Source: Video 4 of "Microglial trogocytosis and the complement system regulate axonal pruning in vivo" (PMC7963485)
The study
The authors image microglia and retinal ganglion cell (RGC) axons in the optic tectum of living albino Xenopus laevis tadpoles, and test how microglia and the complement system bear on the axons and on visual behaviour.

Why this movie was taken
It follows individual microglia near labelled axons in real time, in untreated animals. Red: microglia, labelled with Alexa 594-conjugated IB4-isolectin injected into the third ventricle. Green: RGC axons expressing pHtdGFP, a GFP that keeps its fluorescence in acidic compartments, electroporated into the eye. White: computed colocalization of green and red. Microglia also have some green autofluorescence. Two-photon z-stacks were taken every 6 min in immobilised stage 46–48 tadpoles; some views are 3D renderings with a grid. There are two examples, A then B, with title cards; the file closes on two side-by-side stills labelled Before and After. Timestamp HH:MM; the scale is not stated in the text.

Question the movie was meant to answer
How do microglia behave around labelled axons, and does the green signal associated with a microglial cell change over time or stay the same?

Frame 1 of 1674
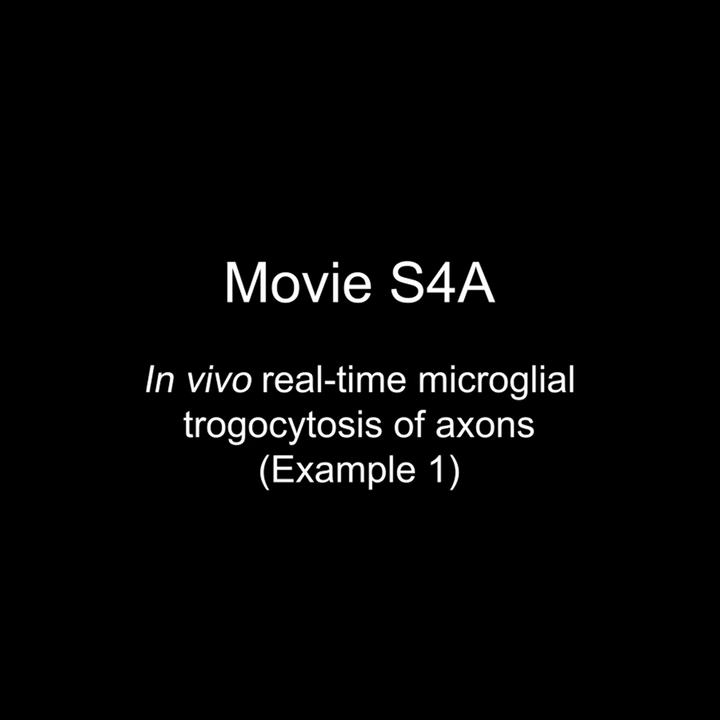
The system is the living optic tectum of a Xenopus tadpole, where axons from retinal ganglion cells in the eye arborise and synapse onto tectal neurons. At stages 46–48 these arbors are still being remodelled, and in work on many species such axons add and withdraw branches continually. Microglia, the brain's resident phagocytes, share this neuropil; elsewhere they are known to extend and retract processes, touch axons and synapses, and digest what they engulf in acidic lysosomes. Complement proteins can tag targets for them.

The experiment asks whether a microglial cell takes pieces from a living axon. Isolectin binds sugars on the microglial surface, while pHtdGFP fills RGC axons and should keep glowing inside a phagolysosome, so ingested axon could be followed within the cell. A rise in green signal after contact would support uptake, whereas a steady level could simply be autofluorescence, and overlap alone could be close apposition.

No cells are visible yet, so their starting state is unknown. The title card names the authors' interpretation, trogocytosis, meaning nibbling of small pieces from a cell that is not engulfed whole. That remains a claim for the coming frames to test.

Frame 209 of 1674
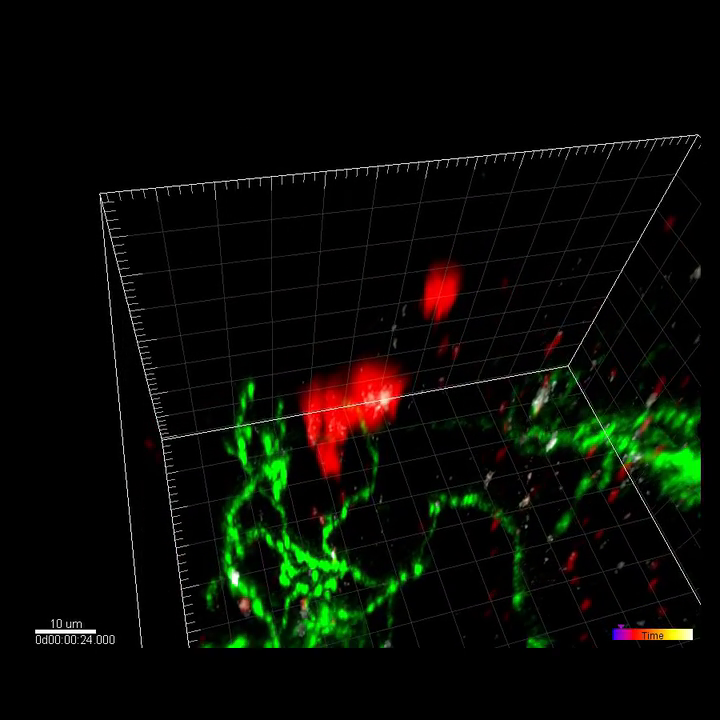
The microglial cell is moving toward the axon arbor and changing shape as it goes. In the close view at 0:06 its elongated, lobed body lies beyond the axon tips; by 0:24 it has come closer and pushed a blunt protrusion down beside a thin RGC branch. A smaller isolectin-labelled body stays behind, and its distance from the main body grows from about 19 to 25 µm, which supports real movement. Actin-driven protrusion probably powers this, perhaps guided by cues from the axon, but neither is shown. At 0:12 another large isolectin-labelled body lies over the arbor tips and is gone from there one stack later. Axons show through it without computed overlap, so it is probably a fast-moving microglial cell at another depth.

The RGC axons form a branched arbor of beaded processes; the beads are probably varicosities, many of them presynaptic sites. No piece visibly leaves the axon. The main cell already holds a small overlap focus, and overlap grows from about 1% of its outline at 0:06 to 3–4% at 0:12 and 5% by 0:18. That rise starts before the protrusion reaches the branch, and its brightest spot lies in the trailing half, so the new encounter does not explain it. Autofluorescence, an earlier meal or a change in cell shape could.

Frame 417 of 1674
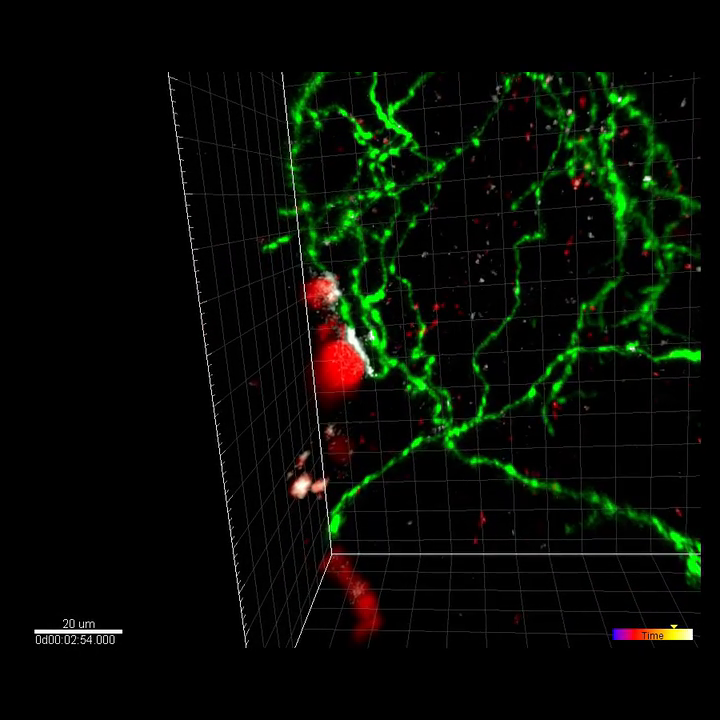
Microglia are patrolling the arbor and making repeated, reversible contacts with it. Over these 2.5 h the cell beside the thin branch joins the trailing body by 0:30, moves off in stretched pieces across the upper arbor at 0:54–1:06, and is probably the one lying against the strands above the main fork from 1:12; the thin branch persists. Another isolectin-labelled cell works along the arbor's opposite edge meanwhile. Strong overlap appears only at 1:12, after crossings that gave little, so it probably marks contact at matching depth. The cell stays pressed there through 1:42, breaks into two or three lobes or bodies reaching toward the fork by 1:54–2:00, then sits on the strands' other side, sending out short processes at 2:30 and rounder at 2:54. The turning view exaggerates some of this, but its changed place relative to the fork supports real crawling, probably driven by actin.

Most overlap follows the cell–axon border, which favours membrane apposition. At 2:36–2:48, however, one or two compact foci lie inside the body away from that border, as a small ingested piece or an autofluorescent lysosome might; they are not evident at 2:54. A smaller, mobile body near an axon tip has overlap throughout from 2:00. The main branches remain continuous, so the axon survives these contacts, and no fragment is seen being taken.

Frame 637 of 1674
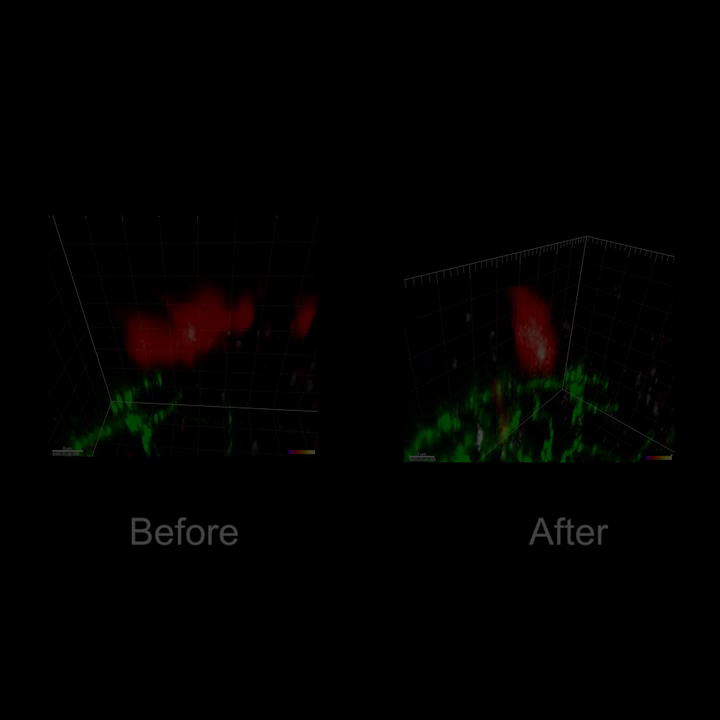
The microglial cell crawls up the axon strands and ends just above the upper arbor, carrying axon-marker overlap inside its body. At 3:24 it is stretched beside the strands, with a small lobe and overlap at their border. At 3:36 it lies along them with a strip of overlap, at 3:42 it has shifted up them with thin extensions and a small internal focus, and at 3:48 a rounded cell sits over the upper arbor. This succession, one stack at a time, makes a single crawling cell likely, though not certain.

Time then stands still while the view tilts, showing that this cell lies above the axons in depth, so much of its apparent contact was projection. Granular overlap persists within it, about 8–10% of its outline in the tilted views, which apposition alone explains poorly. The dimmed Before and After stills agree, with a small patch becoming a broader, granular signal. That fits pHtdGFP held in acidic phagolysosomes after nibbling. Autofluorescence, differing views and axial blur remain alternatives, and no bite was seen. The main axon branches persist.

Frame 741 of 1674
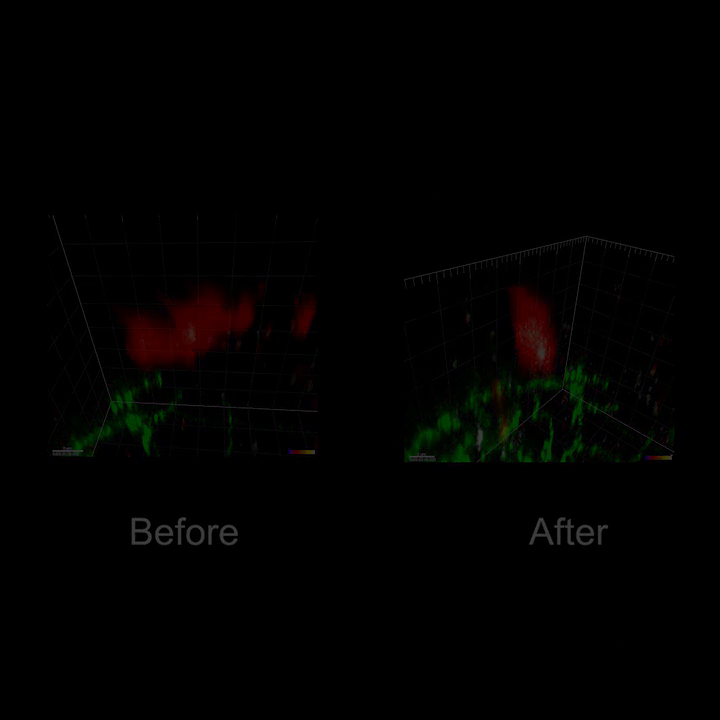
The system does not advance here: the same two stills are held and then fade, so their changing brightness says nothing about the axon marker. Seen at full brightness, they sharpen the comparison. Before, the microglial cell is elongated and lobed, lies clear of the axon tips, and already holds one small focus of overlap covering under 1% of its outline. After, it is compact, and overlap covers about 7%, scattered as granules through its middle and the end facing the axons.

Granules inside the body resemble cargo sorted into several phagosomes or lysosomes, where pHtdGFP should largely survive, so they favour net gain of axonal material by nibbling. The early focus could be autofluorescence or an older meal. The cell's lower end comes very close to the uppermost axons, so blur from them could contribute. Small overlap spots also lie outside the cell in both stills, so colocalization alone does not identify ingested axon. The differing views and cell shapes mean these shares show a direction, not the amount gained.

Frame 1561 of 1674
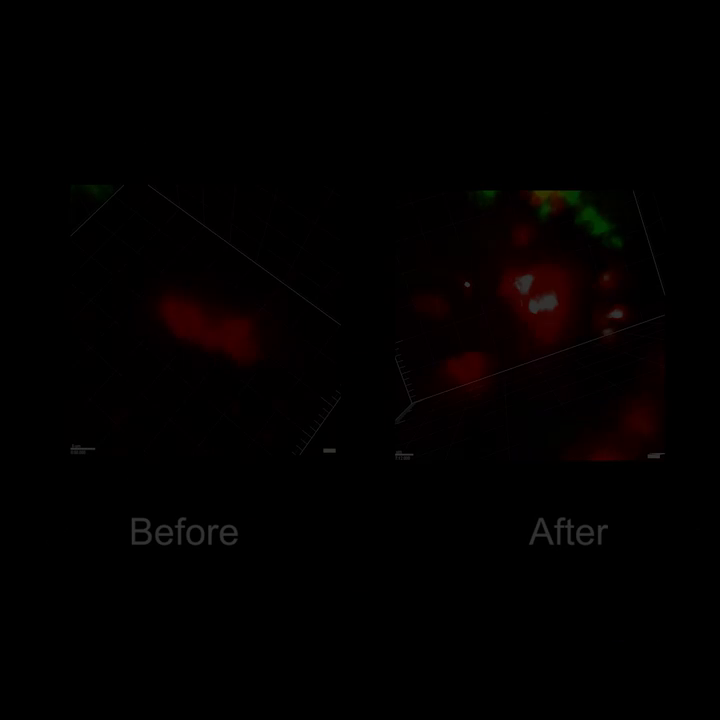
In this second example a microglial cell reaches an RGC axon, and after hours of contact a microglial cell, probably the same one, leaves carrying axon-marker signal. From 0:00 to 0:54 the cell changes shape and briefly seems to split, but stays roughly 6–12 µm from the nearest axon, free of overlap from several angles. At 1:00 it has closed the gap, and overlap appears where they meet. By 2:42 lobed isolectin-labelled bodies, perhaps one cell or several, crowd around a side branch, and overlap covers much of it until 4:00. Overlap then shrinks while the branch stays continuous.

In the body below the branch, a faint internal spot at 4:36–4:54 becomes a compact patch at 5:06. It is small through 5:30, while overlap on the branch returns, and reaches about 16 µm² in projection at 5:36 as the body pulls away. By 5:42 the patch has moved off with the cell. Two patches remain at 7:12, about 8–10 µm from the axon, across a clear gap. Marker travelling with a departing cell argues against simple apposition and fits nibbling into phagosomes; in mouse hippocampal cultures microglia take presynaptic pieces this way (PMC5964317).

The side branch survives. A short twig near the cell bears overlap at its tip at 6:48 and is gone by 7:12. The separation itself falls between stacks. Patch area fluctuates after contact, nearly vanishing at 6:06; some bodies carry overlap from 0:00; and noisy stacks scatter overlap widely. Autofluorescence therefore remains possible.

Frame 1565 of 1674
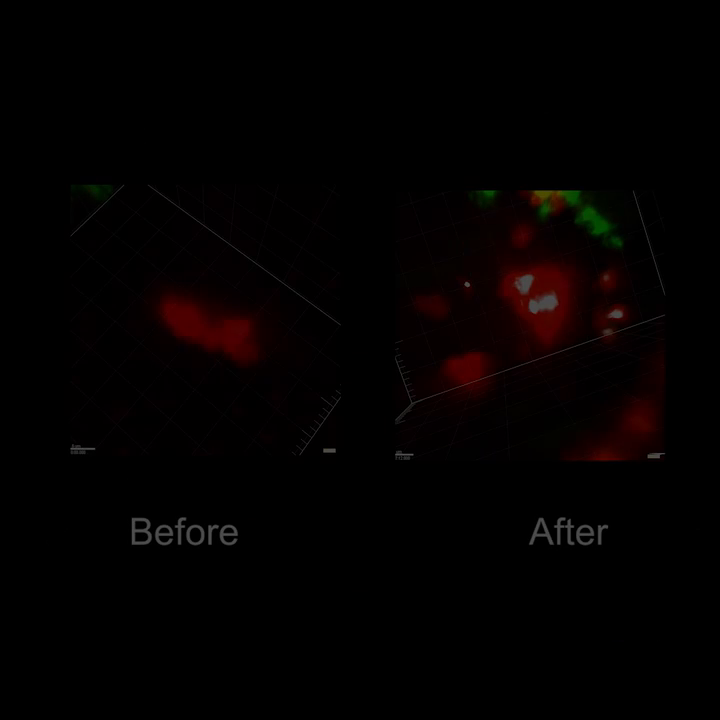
The microglial cell and axons do not change here: the same two stills are only fading in, so the rising brightness is not a gain of pHtdGFP. Their clocks match the start and end of the live sequence, 0:00 and 7:12. The Before cell shows no overlap, as it did from several angles during its first hour, so a hidden patch is unlikely. The After cell keeps the same two compact patches within its outline, with the axons still set apart. That agrees with axonal material held in a few phagosomes or lysosomes after nibbling, though autofluorescent lysosomes remain possible.

The Before view is framed tightly, with only a corner of axon, whereas After includes several bodies and a nearby axon, so the pair cannot be compared as a measurement. Some small neighbours in After also carry overlap while others have none, so isolectin label alone does not produce it, but neither does overlap identify a meal by itself. The stills support a gain; the live contact and departure before them are the better evidence for how it was acquired.

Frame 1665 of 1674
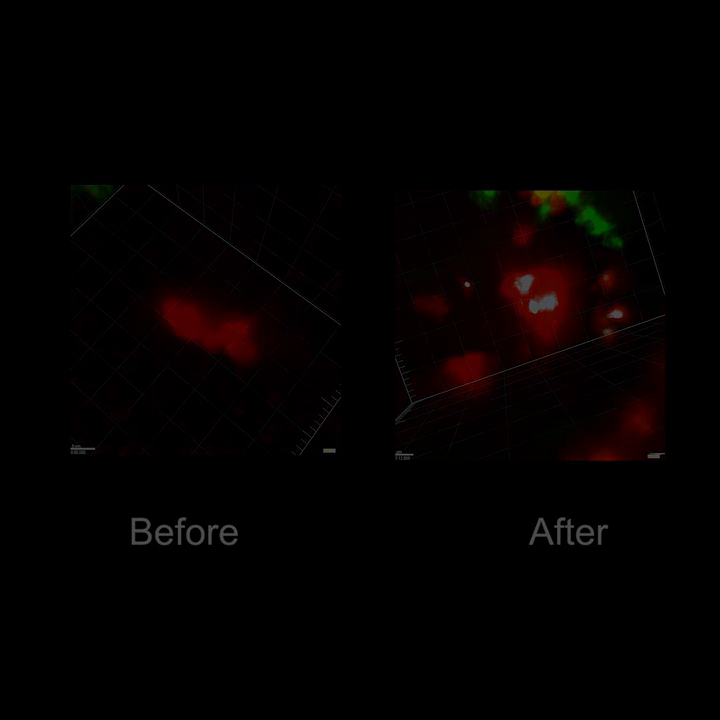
The microglial cell and axons do not change here; the same two stills brighten, hold and fade, so neither the rise nor the dimming reports gain or loss of pHtdGFP. At full brightness the Before cell still shows no overlap. The After cell holds two compact clumps well inside its outline, about 15% of it, with the axons across a gap, as expected if axonal material sits in a few phagosomes or lysosomes.

Because overlap is a computed, probably thresholded signal, weak marker below the cutoff could be missed in Before, and the size of the clumps is not a measure of cargo.

Across both examples, microglia-associated axon signal increases from start to end rather than staying constant, though it fluctuates on the way. In both, the main axon branches outlast close encounters, which fits nibbling better than wholesale engulfment. The second example is the stronger, since its patch grew during contact and left with the cell. The moment of separation was not resolved, autofluorescence is not excluded, and nothing here tests complement.

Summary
In the tadpole tectum, mobile microglia share the neuropil with branched RGC axon arbors. In the first example a microglial cell starts clear of the axon tips with one small focus of overlap. By 0:24 it has advanced and put a blunt protrusion beside a thin branch, but its overlap had begun to rise before that. From 1:12 a cell, probably the same one, lies against the strands with overlap along their border, later crosses to their other side, and by 3:48 sits rounded just above the arbor with granular overlap inside. In the second example a cell free of overlap reaches an axon at 1:00. Lobed microglial bodies surround a side branch, much of it marked by overlap, from about 2:42 to 4:00. An internal patch then forms below the branch, grows by 5:36 and leaves with the cell by 5:42; two patches remain at 7:12. The branches survive. The likely process is nibbling: microglia detach small axon pieces and hold them in acidic phagosomes or lysosomes, where pHtdGFP keeps fluorescing. The moment of separation was not resolved.

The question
Largely answered. Microglia crawl, change shape and contact axons for minutes to hours without visibly severing main branches (frames 175–530 and 880–1513). Microglia-associated axon signal rises overall rather than staying the same: from under 1% to about 7% of the cell outline in the first example's stills (frame 667), and from none to two internal patches in the second (frames 982, 1318–1513). The patch that departs with the cell favours uptake over apposition. The rise is not smooth: overlap fluctuates after contact, and a few noisy stacks scatter overlap over most microglia, so these are directions, not amounts of cargo. Autofluorescence, some overlap already present in other cells at the start, and uncertain identity while bodies crowd together remain limits. Complement is not tested.

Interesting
1. The second cell's internal patch is small through 5:30 and much larger at 5:36, as it pulls away from the branch. Departure may tear a piece free, or cargo taken earlier may only then be gathered. Electron microscopy in mouse hippocampus found axon pieces sinking into microglia without phagocytic cups (PMC5964317). Confidence is low; imaging axon membrane and F-actin every few seconds, then electron microscopy of the same contact, would distinguish these.

2. The labelled microglia are mostly compact, with short processes, and shift their whole bodies along the arbor. In the study's other movies the same label shows long processes and cells switching between amoeboid and ramified-like shapes over 2 h, so compactness may be a state adopted here rather than a label failure. Confidence is moderate; tracking shape against contact in many cells would test it.

3. A short axon twig bears overlap at its tip beside the microglial cell at 6:48 and is gone by 7:12, while the larger side branch persists. Microglia might trim fine twigs, or the twig may simply retract, as RGC branches often do. Confidence is low; comparing twig lifetimes with and without microglia nearby would test it. Animals without pHtdGFP would separately show how much overlap is autofluorescence.

